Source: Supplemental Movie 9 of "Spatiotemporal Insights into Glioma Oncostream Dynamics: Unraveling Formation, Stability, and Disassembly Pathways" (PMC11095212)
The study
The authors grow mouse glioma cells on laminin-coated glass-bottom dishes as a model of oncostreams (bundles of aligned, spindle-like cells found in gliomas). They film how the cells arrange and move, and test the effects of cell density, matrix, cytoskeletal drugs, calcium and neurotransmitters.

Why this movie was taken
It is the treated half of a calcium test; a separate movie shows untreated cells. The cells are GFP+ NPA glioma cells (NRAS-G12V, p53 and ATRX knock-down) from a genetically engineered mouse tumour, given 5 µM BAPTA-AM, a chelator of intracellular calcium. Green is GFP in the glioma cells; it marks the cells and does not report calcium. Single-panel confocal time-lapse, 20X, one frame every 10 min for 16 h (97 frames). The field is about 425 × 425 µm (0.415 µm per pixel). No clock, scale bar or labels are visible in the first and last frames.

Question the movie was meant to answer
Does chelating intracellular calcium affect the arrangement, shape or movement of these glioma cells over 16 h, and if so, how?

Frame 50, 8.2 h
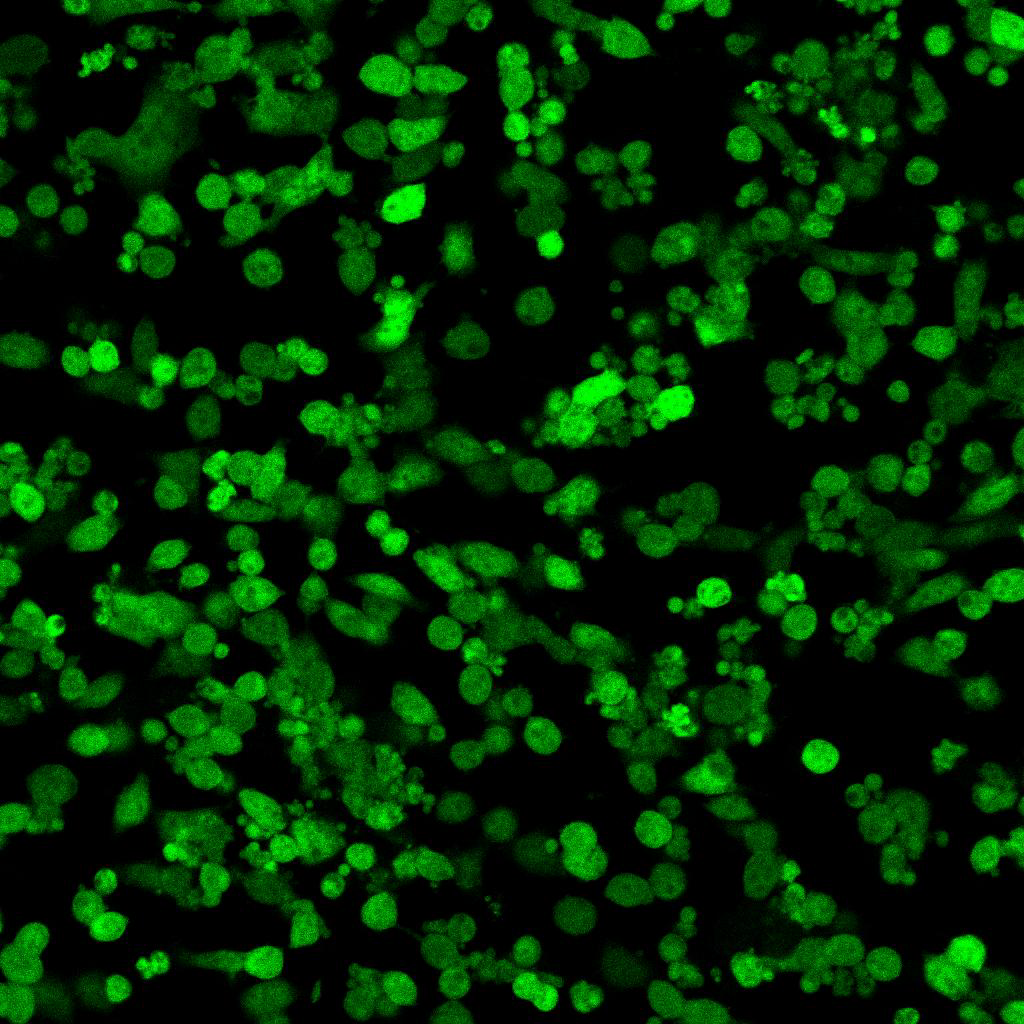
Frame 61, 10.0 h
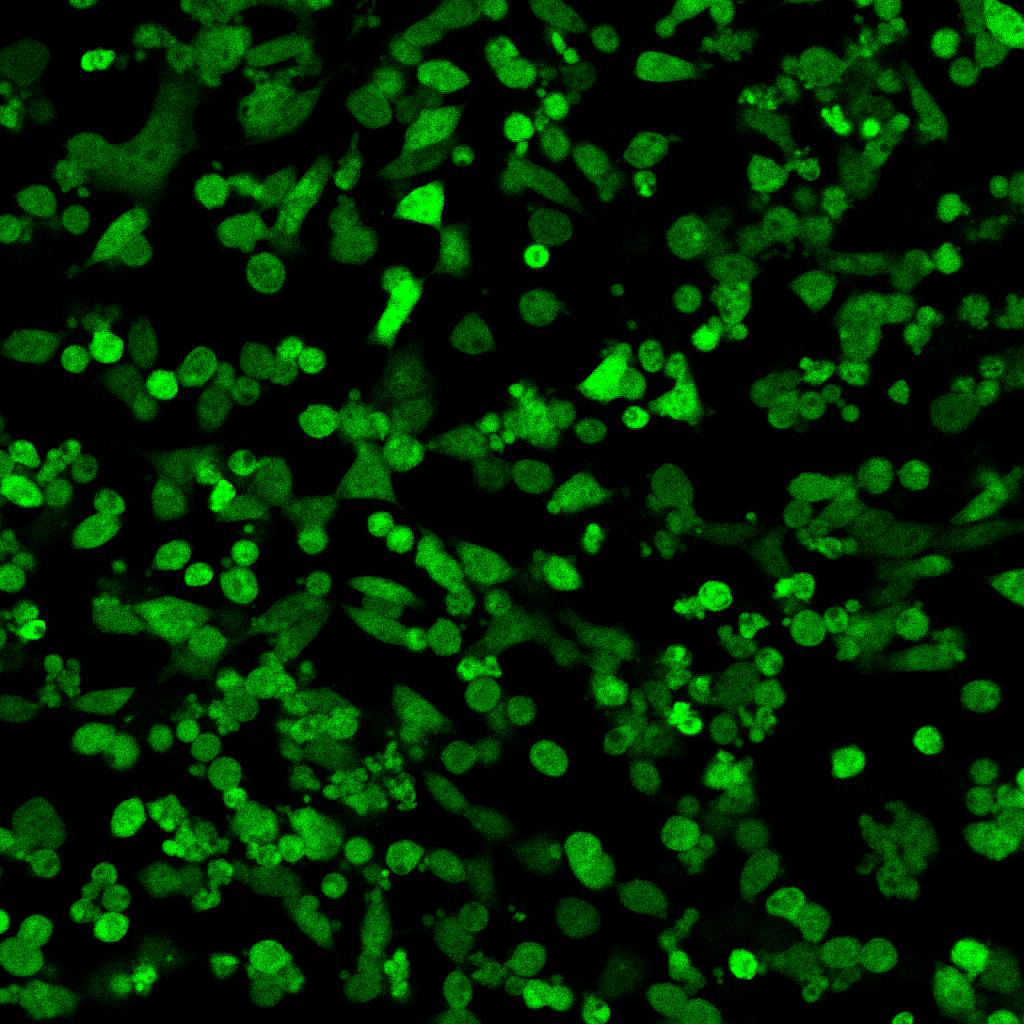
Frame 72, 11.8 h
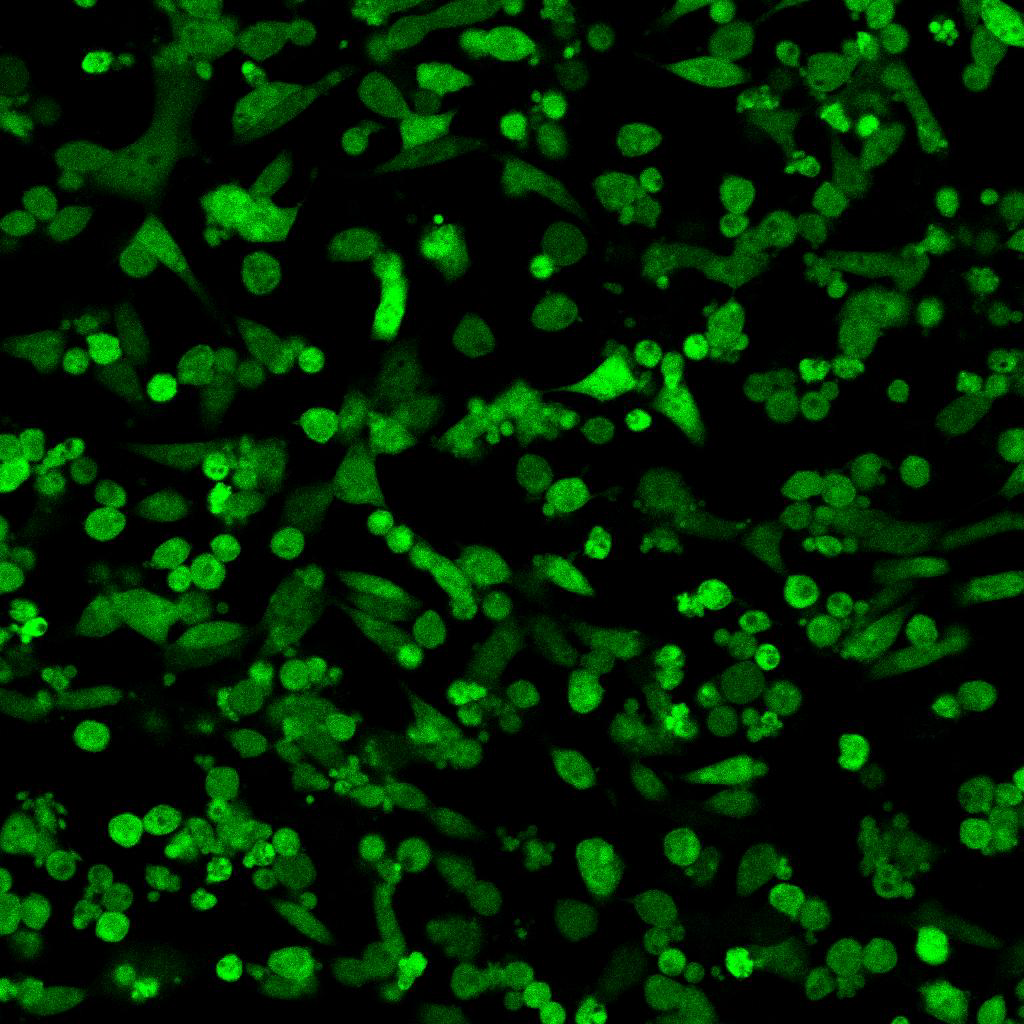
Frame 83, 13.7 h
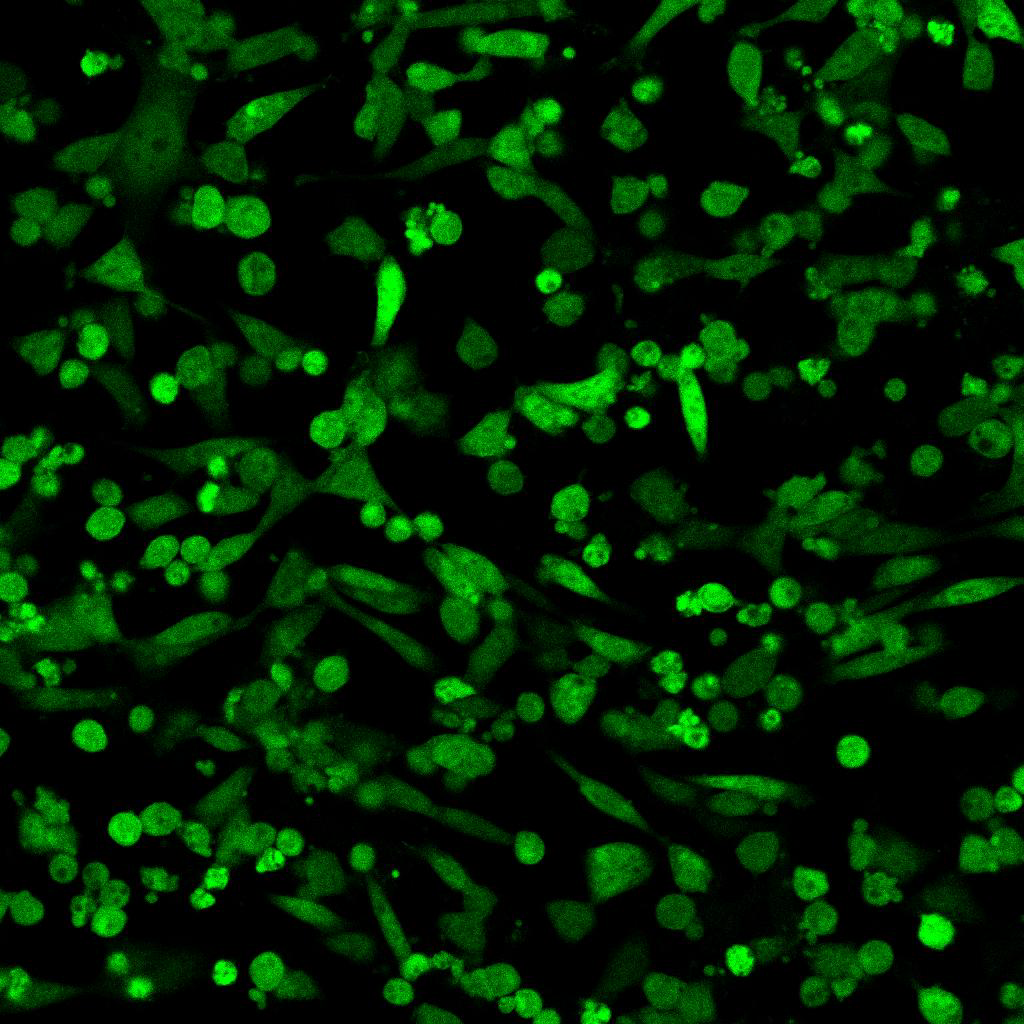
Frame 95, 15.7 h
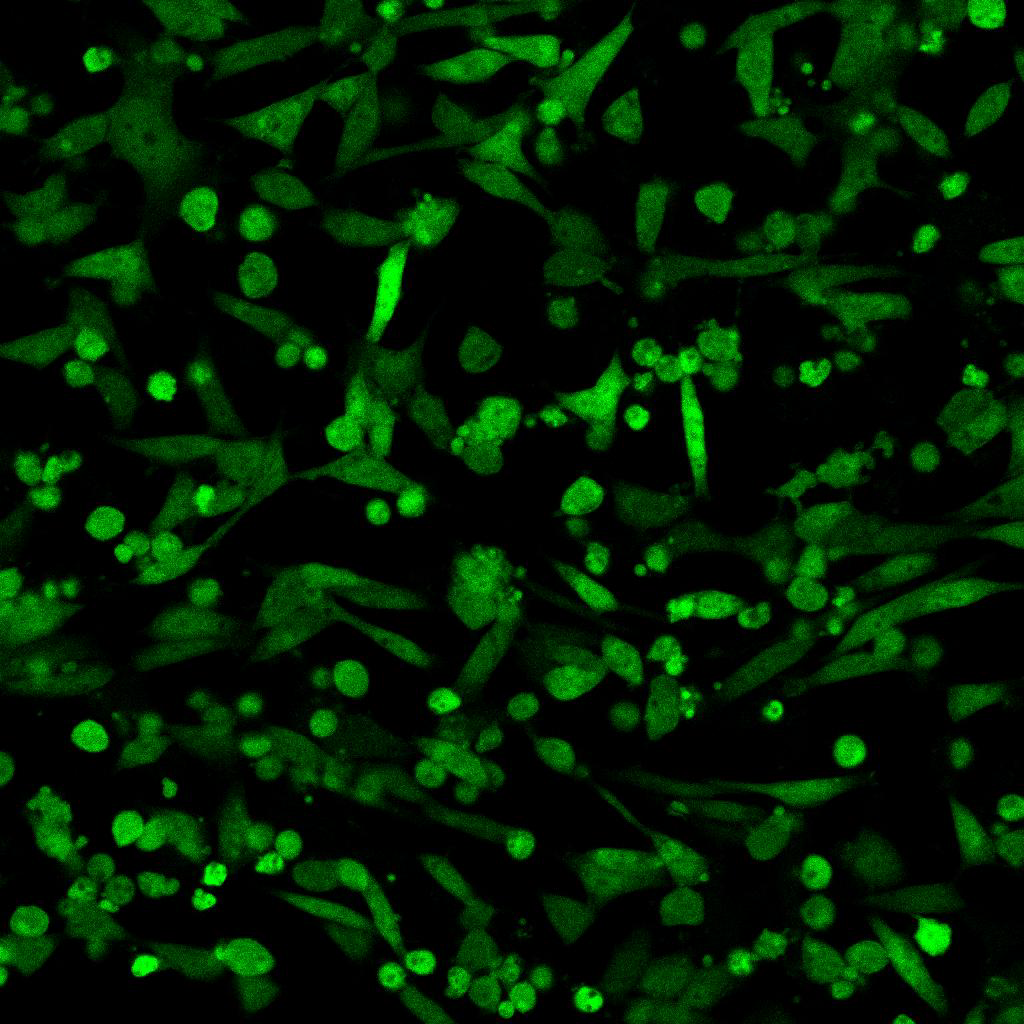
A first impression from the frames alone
A blebbed glioma cell reverses its collapse and regains a full spindle. The frames show this bright cell as a spindle until about 7.7 h. It is a compact blebbed body at 8.2-8.7 h, a rod by 9.5-10.0 h, a tapered spindle by 12.7 h and a long spindle contacting its neighbours at 16.0 h. Its brightness and near-fixed position let one cell be followed through the whole cycle. At 8.7 h a thin strand still links it to the cell above, so a residual anchor may help it survive and re-spread. Blebbing is often scored as death, so this matters for reading the treatment. The cause is inferred: either contraction after adhesion loss, or recovery from early apoptosis (anastasis). By 16.0 h the cell again leans roughly along its original diagonal, which may be axis memory or a pull from the cell it touches.

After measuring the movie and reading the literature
Bleb recovery was probably two touching cells
The tumour cell that seemed to bleb and then recover most likely only shortened and stretched out again, while a dimmer cell touching it did the blebbing and later left the view.

First, what is missing: no nuclear or membrane label, no z-stack and no death marker, so cell identity rests on shape and brightness. One measurement went against me: signal is lost when the dim cell collapses, and the bright cell brightens at that moment.

The first reader saw a bright glioma cell bleb at 8.2-8.7 h and regain a spindle by 16 h. The shape change is real. The bright core is 24.7 um long before the event, 19.4 um at frames 50-53, 26.3 um at 56-60 and 30.8 um at the end, with the same order at three thresholds and no drift to explain it. One bright cell in the untreated movie also shortens and lengthens again, so shortening alone does not need calcium chelation.

The blebs are most likely not this cell's. A dimmer polygonal cell lies against it for hours, with a brightness dip between them in 6 of 10 profiles; the other 4 started too close to the core to tell. The dim cell's edge becomes knobbly at frame 49 and it collapses onto the rod by frame 50. Its blebs merge into a lobe that is dimmer than the rod in 15 of 15 frames. At frames 73-74 the lobe is gone, the connected signal is about a fifth lower than before, and the other neighbour has not gained.

The same movie shows how this misreading arises. Just above and to the left, two separate round cells are visible at frame 38. The upper one blebs, sits on the lower one like a lobe and vanishes between frames 64 and 66; the lower one, not seen to bleb, then spreads. A lower-right cluster also loses a blebby body and leaves a flat cell. The reader's earlier example blebs and smooths but is lost to view without a spindle. So 0 of 4 blebbed bodies followed was seen to re-form a spindle. They were chosen by eye, and this says nothing about the rate in the whole field.

I put the two-cell reading at about 85% and a flap of the bright cell, shed and partly taken up, at about 10%. Why the bright cell shortened, whether its neighbour died, and the role of the strand are untested.

The paper shows rounding in Figure 9J and slower speed in Figure S5, and no single-cell recovery was found in it. Recovery after blebbing is published for marked, individually followed cells after washout, and rounding with retraction fibres after adhesion loss is known. Nothing new is established here.

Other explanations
(1) The dim part was a flap of the bright cell which blebbed, was partly taken up and shed the rest, about 10%. For: the bright body brightens at frames 50-53 and the boundary blurs at 65-73. Against: brightness dip, own outline for hours, lobe stays dimmer, bright body shows no lasting gain (298-307 at frames 40-43, 279-285 at 74-75). (2) Bright cell recovered from apoptosis (anastasis), about 2%: no blebs clearly its own, no death marker, no washout. (3) Focus or drift made the shortening, under 3%: nearby cells do not change together and field shifts are small. (4) Adhesion-loss contraction of the bright cell: compatible with the length change, untested. The strand as anchor and axis memory cannot be tested on 1 cell; the tip touches the upper cell at the end, so pull or contact guidance fits as well.

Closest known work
Nearest: PMC10329692 (opened in part): individual neuronal-line cells followed through shrinkage and blebbing and back to normal after ethanol washout. Same as the claimed event; differs in washout, markers and clear single-cell identity. PMC5655817 (opened in part): review of anastasis, with caspase evidence lacking here. PMC10165398 (opened in part): interphase cells losing adhesion round up leaving retraction fibres and can re-spread; nearest to the real shape change, but after Accutase. PMC7614879 (not opened; abstract opening): retraction fibres as shape memory in mitosis. Left as new: nothing established; only the unproven case below.

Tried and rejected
Conservation of signal across the collapse: came out against a clean transfer (655 to 507). Perpendicular profile: indecisive, replaced by a centre-to-core profile. Field-wide elongation: only 3 to 63 isolated objects per frame, biased, no population claim made. More spindles late in the movie is an impression by eye. Frames 72-73 of the connected mask join another cell and were not used. Control lengths after frame 19 not used as numbers. ROI signal after frame 75 rises as other cells enter.

